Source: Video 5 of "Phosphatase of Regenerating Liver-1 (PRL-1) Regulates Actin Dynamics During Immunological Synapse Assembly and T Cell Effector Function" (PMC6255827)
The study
The authors examine the phosphatase PRL-1 in human CD4 T cells, asking where it is located and what it does when T cells are activated and form an immunological synapse, the contact with an antigen-presenting cell.

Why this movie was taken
It looks at the early adhesion of a T cell to an activating surface that stands in for the antigen-presenting cell. A live Jurkat cell (human CD4 T cell line) expressing GFP-PRL-1 and CD3ζ-mCherry (a T-cell receptor complex subunit) settles on glass coated with ICAM1-Fc, anti-CD3ε and anti-CD28. TIRF microscopy, penetration depth 150 nm, shows only fluorescence close to the glass. Left: GFP-PRL-1 in pseudocolour (colour indicates intensity). Middle: CD3ζ-mCherry, red. Right: merge, GFP-PRL-1 green and CD3ζ-mCherry red. One frame per second; the printed clock (minutes:seconds) runs from 00:00 to 01:39. Scale bar 10 µm. No drug treatment is mentioned.

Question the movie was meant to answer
How are PRL-1 and CD3ζ distributed at the contact surface during early adhesion, and how do their distributions compare over time?

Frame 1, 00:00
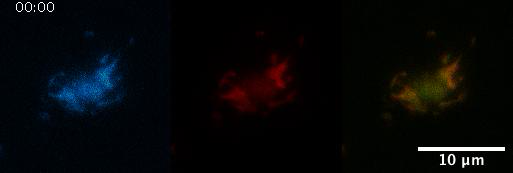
This Jurkat T cell is making its first contacts with a surface that imitates an antigen-presenting cell: anti-CD3ε engages its T-cell receptors, anti-CD28 supplies costimulation, and ICAM1 holds its integrin LFA-1. From other work, engaged receptors are phosphorylated by Lck on CD3ζ, ZAP-70 is recruited, and branched actin pushes the membrane outward while receptor microclusters form and move inward. PRL-1 is a phosphatase with a prenyl tail and a basic stretch that let it bind the plasma membrane and endosomes, so it could sit close to these signalling sites. The movie asks whether it arrives with CD3ζ or follows its own pattern.

The cell has landed but barely spread. Its membrane lies within TIRF range over a ragged footprint about 8 µm across, with a few isolated spots beyond it that are probably tips of microvilli or ruffles touching down. CD3ζ is concentrated in patches toward opposite sides of the footprint, and PRL-1 is enriched there too. PRL-1 also fills the middle, where CD3ζ is weaker, so the overlap is partial. Both signals are dim; closer membrane would brighten both proteins together, so shared patches alone do not prove molecular association, whereas the differing ratio in the middle suggests a separate PRL-1 pool, at the membrane or just beneath it.

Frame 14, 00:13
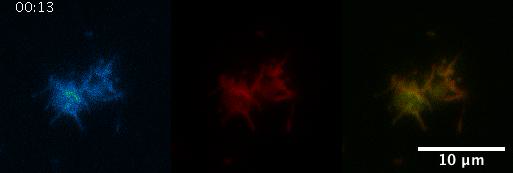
The T cell is probing the surface more than spreading over it: its footprint stays roughly the same overall width but reorganises into two lobes joined by a narrow bridge. From about 4 s the cell puts out thin processes, and by 13 s several radiate a few micrometres from the lobes. Their shape and turnover within seconds suggest actin-driven filopodia or microvilli, which would let receptors and LFA-1 sample more ligand before a broad lamellipodium forms.

PRL-1 builds up in the interior of one lobe from about 6 s and remains highest there. CD3ζ also brightens in this lobe, but less, and extends along ridges and processes; it is about twice as strong as PRL-1 in the other lobe's rim. Tighter adhesion would raise both signals, so the PRL-1-rich core probably includes local recruitment or a pool beneath the membrane. The original central area dims in PRL-1 as the cleft opens, yet what remains there and in the second lobe's interior is still relatively PRL-1-rich. The membrane has probably lifted or rearranged around a PRL-1 pool that belongs to the cell's interior, while rims and processes carry mainly receptor.

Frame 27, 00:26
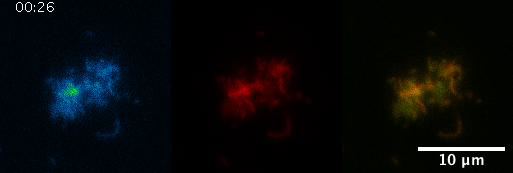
The T cell is moving from probing with thin processes to holding the surface with broader contact, though it is not yet spreading outward. Its radiating processes are most prominent around 15–20 s, then mostly shorten or leave the TIRF layer, and both lobes become blunter and more evenly filled. Actin is probably being reorganised from bundles into a flatter, branched network. One long process bends into a hook whose visible part is separate from the footprint, so its base has probably lifted off the glass.

PRL-1 gathers from a broad, patchy area into a focus 1–2 µm across beside the bridge, distinct by 22 s and still there at 26 s. CD3ζ is now also strongest there, so this peak could partly be tighter membrane apposition, making the earlier case for separate PRL-1 recruitment less secure. Vesicle delivery or early receptor clustering remain possible. Elsewhere the two still differ: PRL-1 is relatively stronger within the lobes, CD3ζ along the second lobe's ridges and the hooked process.

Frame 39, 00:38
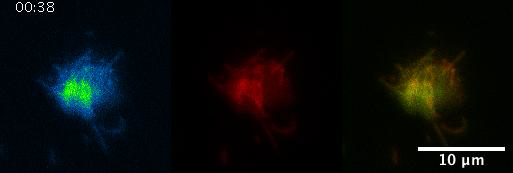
The T cell is closing its gaps and turning the two lobes into one continuous contact. The cleft between them narrows and is filled by about 36 s; the contact's long axis stays near 9.5 µm while its area grows only from about 48 to 56 µm². The membrane is therefore mainly being pressed down within and beside the existing footprint, probably by LFA-1 and receptor binding as the actin cortex flattens. Probing continues: from about 32 s new straight processes extend from the edge. The hook also gains a visible link by 31 s, but to the first lobe beside the cleft rather than to the second lobe's tip, where its straight form had stood. It may be one long process whose middle had been off the glass, or a process caught by the first lobe.

PRL-1 expands from its focus first into a second spot, then along the ridge bordering the cleft, where CD3ζ is also strong, and by 38 s into a compact zone about 3 µm across. Closer apposition probably explains part of this. However, the PRL-1 to CD3ζ ratio in this zone rises by about half from 26 s, and the contact as a whole shifts the same way, while CD3ζ remains relatively stronger at the rim and in processes. That favours some separate PRL-1 recruitment. In unstimulated Jurkat cells membrane PRL-1 is refilled mainly by a fast-diffusing pool rather than by recycling endosomes (PMC7793866), so recruitment need not involve vesicles.

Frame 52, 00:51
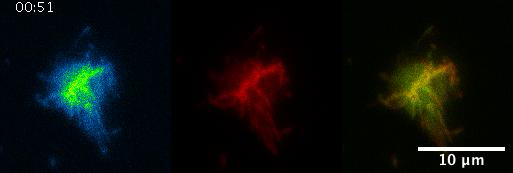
The T cell is now extending its contact in one direction, turning a region of thin probing processes into a broader sheet. From about 42 s the contact widens around the base of the processes on the side where the hook had formed, and by 51 s it is a tapering extension several micrometres long. Branched actin filling in between filopodia, with LFA-1 and receptors holding the membrane down, would explain this. Elsewhere, long processes appear at 44–48 s and mostly shorten or leave the TIRF layer within seconds, so not every probe is stabilised.

PRL-1 brightens and changes from a compact zone into a branched ridge that reaches into the former second lobe by 51 s. CD3ζ forms a matching ridge, so a fold pressed against the glass probably explains much of this overlap; the contact is continuous but not evenly flat. PRL-1 remains relatively stronger in the areas flanking the ridge, whereas CD3ζ is relatively stronger at the second lobe's rim and in the new extension, so PRL-1 does not simply follow the receptor.

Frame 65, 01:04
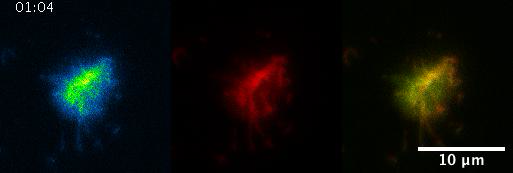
The T cell is pulling back the extension it had just made and consolidating a more compact contact. The extension first broadens, until about 55 s, but by 58 s its sheet has mostly left the TIRF layer. Thin straight strands and isolated spots remain, probably retraction fibres and tips still held by antibody or ICAM1. Adhesion there did not outlast the protrusion, perhaps because actin retracted or the membrane lifted. By 1:04 the opposite margin has also drawn in, so early spreading is still reversible. A small CD3ζ-rich arc appears on the glass apart from the contact from about 0:57 and stays, probably a curled process tip or a shed membrane fragment.

PRL-1 shifts from a branched pattern to the main CD3ζ ridge, forming a focus there by 1:00 that peaks around 1:02 and then dims slightly. Between 0:58 and 1:02 PRL-1 on the ridge rises by about 40% while CD3ζ stays level, so closer membrane alone does not explain the gain; local recruitment or exchange from a cytosolic pool could contribute. The contact as a whole is now at its most PRL-1-rich relative to the receptor, after a rise that began around 0:30. CD3ζ remains relatively stronger at the ridge's outer end and in peripheral remnants, PRL-1 in the flanking interior.

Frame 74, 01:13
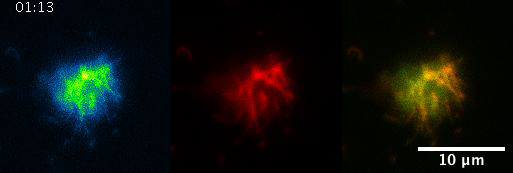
The T cell is spreading again after its retraction, so the compact contact at 1:04 was a pause rather than a settled state. A faint sheet advances 1–2 µm on the PRL-1-rich side by 1:10–1:12, while the opposite margin also extends slightly; the contact area grows by about a quarter. At 1:13 a thin CD3ζ-rich process reaches out from the front of this sheet. The contact stays folded: CD3ζ sharpens from about 1:07 into ridges that fan out from a node on the main ridge and arch around a CD3ζ-poor area. Actin bundles or folds beneath the membrane could organise this pattern, though actin is not labelled. The long trailing processes mostly shorten or leave the TIRF layer by 1:13.

The PRL-1 focus rebrightens, peaking around 1:07–1:08, then persists as a smaller spot at the node while PRL-1 extends along the ridges and into the area under the arch. CD3ζ brightens at the node too, so closer apposition may explain much of this. By 1:12–1:13 a short limb inside the arch carries both proteins. The flanking sheet and the rest of the arch interior remain relatively PRL-1-rich and the outer ridges CD3ζ-rich, supporting overlapping but distinct distributions.

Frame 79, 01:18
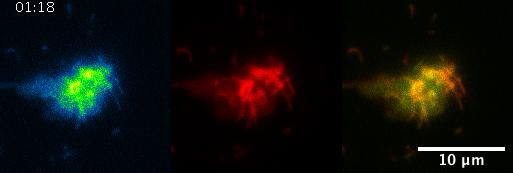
The T cell is extending toward a new side, not back over the area it gave up around 0:58. From about 1:14 a sheet widens along the thin process that appeared at 1:13 ahead of the earlier faint sheet, and by 1:18 it forms a tapered extension at least 4 µm long, with a thin tip running beyond it. A process that already touches ligand could guide spreading, with actin filling in behind. Meanwhile the processes opposite the node shorten, and scattered CD3ζ spots appear away from the contact, probably tips of microvilli or ruffles touching down, so probing continues.

PRL-1 changes from one main focus to several: it brightens along the inner limb of the arch at 1:15 and condenses into a second focus by 1:18. CD3ζ strengthens there too, so closer apposition or shared clustering could explain it. The short limb under the arch rounds up into a smaller spot by 1:16–1:17, and PRL-1 and CD3ζ peak in it together, so it is more simply a point of membrane pressed to the glass, or a structure carrying both, than a PRL-1 vesicle. The extension starts strongly CD3ζ-rich and PRL-1 only partly catches up by 1:18. A CD3ζ spot that flashes inside it at 1:16 has no PRL-1 counterpart, so the receptor can also concentrate without the phosphatase.

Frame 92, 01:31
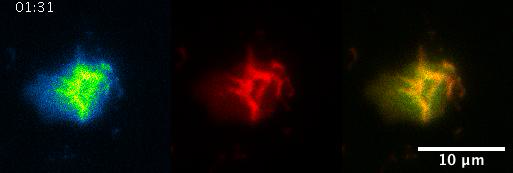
The T cell is turning its narrow extension into a broad, blunt lobe, which suggests a change from process-guided extension to lamellipodium-like spreading. The extension's tip first pulls back by 1:20, then its sides fill in, and by 1:27–1:31 it is a rounded, smoothly and faintly labelled sheet, probably flat membrane pushed by branched actin and only loosely apposed. Thin processes still come and go, around 1:20 and 1:27, and one CD3ζ-rich process beside the node is visible by 1:23 and persists as a stub at 1:31.

Until about 1:27 small CD3ζ spots, some 0.5 µm wide, move within the extension without matching PRL-1 peaks. At 1:25–1:27 one shifts toward the central ridges and seems to join them at roughly 0.5 µm/s, if it is the same spot. TCR microclusters carried by actin flow in Jurkat cells average about 0.05 µm/s (PMC12936205), so a receptor-bearing vesicle or a moving ruffle tip is at least as likely as a microcluster. PRL-1 meanwhile spreads into the lobe, reaching the contact's average balance with CD3ζ by 1:25–1:27.

CD3ζ gathers into a bright node on the arch's inner limb at 1:22–1:24, which then opens into branching ridges around CD3ζ-poor pockets. PRL-1's second focus broadens and redistributes along this limb, so it was a transient concentration. By 1:31 PRL-1 peaks follow the main ridge and this limb, probably partly because folds press both proteins close to the glass. PRL-1 dips only shallowly in the pockets and the outermost ridges stay CD3ζ-rich, so the distributions have become more alike centrally without becoming identical.

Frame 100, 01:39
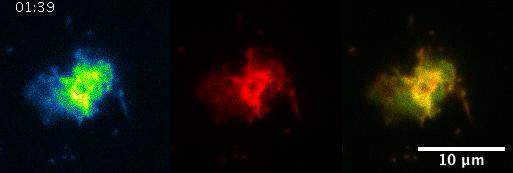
The T cell is drawing its central folds into a compact ring while its edge keeps probing. The broad lobe keeps its reach, but by 1:34 its smooth sheet has become patchy and ragged and again somewhat CD3ζ-rich, probably as parts of the membrane lift and others grip the ligand. On the opposite side a straight, CD3ζ-rich process several micrometres long appears at 1:34–1:35 and persists, changing angle.

CD3ζ's branching ridges shorten and merge: the elongated pocket between them, nearly 3 µm long at 1:31, shrinks to a round one about 1 µm wide by 1:38–1:39. Contracting actin or converging folds could do this. The ring is far too small and early to be taken for a mature synapse's concentric zones. The strongest PRL-1 moves by 1:36 from the node on the main ridge to the ring's margin, and its dip in the pocket, shallow before, deepens toward that of CD3ζ, so central overlap has increased, partly through shared membrane apposition. The margin beside the process, previously lined by CD3ζ-rich ridges, becomes relatively PRL-1-rich. The movie thus ends with the two proteins overlapping centrally but still differing at the periphery.

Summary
The T cell uses anti-CD3ε, anti-CD28 and ICAM1 to grip the surface while actin, unlabelled here, probably drives repeated probing, adhesion and retraction. At 0:00–0:13 thin processes radiated from a ragged contact that split into two lobes. By 0:26–0:38 the lobes filled and merged with little outward growth. A first extension at about 0:42–0:55 was lost by 0:58, leaving strands (1:04). Spreading resumed on another side, where a sheet followed a thin process to form a tapered extension by 1:18, a broad lobe by 1:31 and a ragged edge by 1:39. Despite the reversals, the contact area doubled, from about 38 to 76 µm².

Both proteins brightened at the contact about fourfold. PRL-1 went from diffuse to a focus (0:22–0:26), then a ridge and several foci (1:04–1:18). CD3ζ formed ridges that closed into a small ring by 1:39. No mature synapse pattern appeared.

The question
PRL-1 and CD3ζ are both at the contact from the first frame and overlap incompletely throughout. PRL-1 is relatively strong across the interior (0:00, 1:04). CD3ζ is relatively stronger in ridges, margins and thin processes (0:26, 1:18). Within the brightest part of the contact their match improves in steps: the correlation is about 0.55 in the first 13 s, 0.8 by 0:26–0:38, and 0.9 at the end, when both outline the same pocket. The periphery still differs.

Their balance also changes. PRL-1 gains on CD3ζ by roughly 40% between about 0:30 and 1:03, then CD3ζ catches up as the new extension forms (1:15–1:25). PRL-1 therefore arrives partly on its own schedule. The ratio is in display units, and the brightest CD3ζ ridges reach the display limit after about 1:13.

The movie answers partly. It shows the distributions in one cell clearly, but has no membrane reference, so closer apposition may account for some shared brightening. It cannot establish molecular association or PRL-1 function, or prove recruitment, and stops before a mature synapse.

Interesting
Thin processes look CD3ζ-rich and PRL-1-poor (0:26, 1:18), and so do those of a second, well-spread cell in a companion movie. From other work, TCRs are concentrated on T cell microvilli (PMC8222282). I am fairly confident in the pattern, less in the cause, since a thin process also excludes most cytosolic PRL-1. A membrane marker, cytosolic GFP and a prenylation-deficient PRL-1 would test this.

PRL-1 foci form and disperse within seconds, but the one under the arch at 1:17 coincided with CD3ζ, so it is not evidence for a PRL-1 vesicle. Photobleaching work found that membrane PRL-1 in Jurkat cells is refilled mainly by fast diffusion and cytosolic exchange, not recycling endosomes (PMC7793866). Recruitment may therefore follow membrane charge or local actin; a review by the group that works on PRL-1 at the synapse says it accumulates at scanning membranes where F-actin polymerises (PMC6607956). Folds could mimic the foci, so labelled membrane and actin with photobleaching would separate these ideas.

CD3ζ spots without PRL-1 moved in the new extension (1:16–1:27), and one seemed to join the ridges much faster than typical TCR microclusters. A receptor vesicle is a guess; faster imaging with an endosome marker would test it.

CD3ζ closes around a pocket about 1 µm wide by 1:39, and PRL-1 dips there too. It could be lifted membrane or an actin-organised adhesion structure. The pocket is clear, its identity a guess. Interference reflection microscopy plus labelled actin and LFA-1 would test this, with longer recordings showing whether it persists.

